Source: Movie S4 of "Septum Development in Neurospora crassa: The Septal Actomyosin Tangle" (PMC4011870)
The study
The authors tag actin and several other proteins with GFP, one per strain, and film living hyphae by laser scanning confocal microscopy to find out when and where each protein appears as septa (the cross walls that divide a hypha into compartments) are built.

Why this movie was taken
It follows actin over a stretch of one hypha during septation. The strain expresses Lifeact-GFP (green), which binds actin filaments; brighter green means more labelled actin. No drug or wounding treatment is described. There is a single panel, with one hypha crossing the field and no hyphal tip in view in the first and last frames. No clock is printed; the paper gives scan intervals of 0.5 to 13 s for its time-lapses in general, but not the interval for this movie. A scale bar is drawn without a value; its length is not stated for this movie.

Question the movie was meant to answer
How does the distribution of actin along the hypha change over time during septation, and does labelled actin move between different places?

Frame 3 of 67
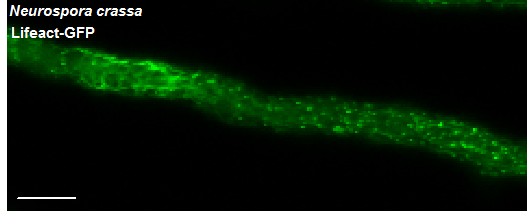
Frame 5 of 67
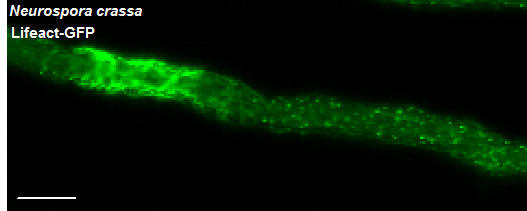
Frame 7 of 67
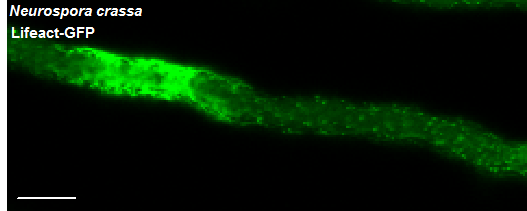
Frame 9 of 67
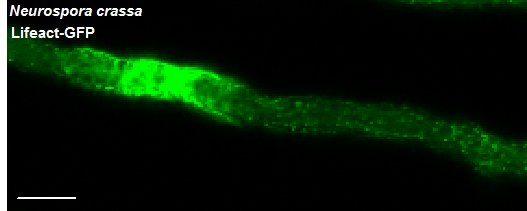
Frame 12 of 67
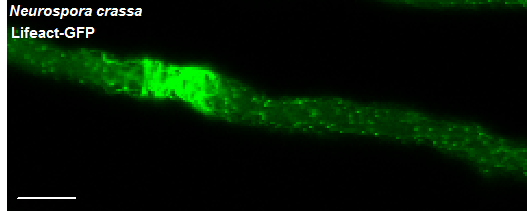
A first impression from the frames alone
Both sites seem to go through two rounds of actin assembly: a dense tangle compacts and weakens, then a looser mesh regrows and yields the lasting ring. Seen: at the first site a dense tangle appears by frame 3, shrinks to a dimmer belt about one hyphal width long by frame 17, re-expands as mesh in frames 19-23, and becomes a sharp bar by frame 25. At the second site, mesh appears by frame 27, compacts to a narrow band by frame 40, is weak in frames 42-44, regrows as mesh in frames 46-51, and becomes a sharp bar by frame 53. Start to first compaction takes about 13-14 frames at both sites, and start to clean ring about 22 and 26. The notes treat the re-expansion at site one and the dispersal at site two as separate events; side by side they look like one repeated programme. Inference: a first contraction may fail or be a preparatory step (clearing or marking the cortex), and a second pulse of formin activity builds the stable ring. The background describes one tangle condensing into one ring. Caveat: the minimum at site one falls in a shallow section, the one at site two in a median section, and the scan interval is unknown.

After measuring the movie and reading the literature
Some fungal cross-walls assemble their actin twice
At 4 of 9 wall-building sites that could be followed to an outcome in living fungal filaments, actin gathered, faded and gathered again at nearly the same place; three of the four then made a lasting ring and one gave up, while the other five sites managed it in one round.

Not tested first: no time-resolved z-stacks and no formin, myosin or membrane marker exist for these hyphae, so total actin and cause are unknown.

Neurospora builds a cross wall by laying down a broad cortical actin tangle, described as condensing once into a contractile ring. In this movie both sites (2 of 2) do something else. At site 1 the tangle peaks at frames 8-9, falls to about a fifth of that signal by frame 17, rises about 2.4-fold by frame 23, and leaves a sharp bar at frame 25. At site 2 the dense tangle of frame 34 collapses to faint edge spots by frame 43; a new mesh grows and becomes a bar by frames 53-54.

The main worry is refocusing at frames 13, 34 and 47. At site 2, collapse and first regrowth (bright pixels 115, 173, 259 in frames 43-45) fall at nearly constant hyphal width with the neighbouring ring unchanged; most regrowth was seen only after the refocus. At site 1 the plane drifts one way while the signal falls and rises, so the trough is real but the peak heights are uncertain.

Across movies, 4 of 9 sites that could be followed show two pulses: both here, one S1 branch that made a ring, and the S6 site called aborted (1334, 185, 1503 bright pixels), which still failed. Five of nine used one round, including three leading-hypha sites. The evidence is uneven: the S1 branch only halves (232, 116, 172), a bud emerges beside it, and deep collapse followed by a ring is seen only in the main movie's hypha. The S1 branch dip is not a whole-field focus change. Narrow hyphae are not a sufficient explanation, since an equally narrow S1 hypha used one round.

The best reading is failure and retry: a first condensation does not stabilise, and the site assembles again. This is inference. A mode specific to some hyphae fits nearly as well, and light stress is not excluded for S4 and S6. Part of the second mesh, mainly at site 1, is probably the tipward cloud the paper describes (Figs 4A, 5). The reader's second formin pulse has no direct support; the paper places formin in ring maturation.

The source paper reports occasional abortion with reassembly at a distance and draws a single linear sequence; Figs 2 and 3B show one condensation. The Neurospora MST-1 paper also describes one coalescence. What is left as new is same-site re-assembly. The decisive test is z-stacks with formin and myosin, counting one- and two-round septa in main hyphae and branches.

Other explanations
1. Obligatory two-step programme in all septa: for, similar timing at two S4 sites; against, 5 of 9 followed sites use one round. About 3%.
2. Two-step mode of particular hyphae (narrow, secondary, closely spaced septa): for, S1 two-pulse site is in a branch (about 12 px wide; main hyphae 18-21 px), S6 sites are about 26-42 um apart by its 10 um bar versus 93 um in leading hyphae. Against, the S1 bottom hypha is equally narrow (about 13 px) and single-round; S4 has no calibrated scale. About 20%; not separable from retry with these counts.
3. The re-expansion is the tipward cloud leaving for the next site, as the paper describes (S4, S5; Figs 4A, 5): for, mesh moves right of the ring at site 1 in f21-31 and spreads right at site 2. Against, at site 2 no ring exists in the trough and regrowth starts as a patch on the septation plane and yields the ring. Probably contributes to the site-1 mesh; about 15% as the whole account at site 1, under 5% at site 2.
4. Focus or gain change: excluded for site-2 collapse and regrowth onset; partly open for depth and height at site 1. About 7%.
5. Light stress in high-magnification imaging: not excluded for S4 and S6, which supply 3 of the 4 two-pulse sites; the S1 branch is the only low-magnification case. It would be a cause of failure, compatible with retry.

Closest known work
PMC4011870 (source, opened; nearest): dispersal of a coalescing tangle and reassembly elsewhere. Same: a condensed actin band can dissolve. New here: re-assembly at the same site that ends in a ring (3 sites), and two pulses at the site called aborted (1).
PMC3998894 (Neurospora MST-1; opened, passages only): wild-type tangle coalesces to a ring after 2-3 min, once; mutants have disorganised meshwork and spirals. No same-site second round in the passages read.
PMC5068959, PMC3275627 (abstracts only): fission yeast continuously repairs or re-establishes the ring under low latrunculin; same idea of retry, drug-induced.
PMC2654139 (abstract only): ring disassembly and reassembly at ectopic positions in grasshopper spermatocytes after manipulation.
PMC9206115, PMC4905281 (abstracts only): excitable Rho/F-actin waves around animal cytokinesis.

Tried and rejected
Focus drift as full account: rejected for site 2, only reduced for site 1. Near-duplicate frames: none flagged. A blind peak test is not specific alone: it also flags S1 main B because its ring brightens, so peaks were checked against images. Focus control for the S1 branch: flank width steady (10.8-12.8 px, f51-81) and the main-hypha ring steady (110-140 px), so no whole-field focus or gain change explains its dip. Hyphal width as the cause: weakened by the narrow single-round bottom hypha. Fig 4A as the same hypha as S4: judged different by outline. S6 right site dips at a shallower plane; not counted. S6 middle pulses also cross a refocus at f17, but the fall f11-16 and the rise f17-19 each occur at steady width. S1 excess signal has an unstable baseline, so bright-pixel counts were used. S4 interval is unknown; no minutes are given.

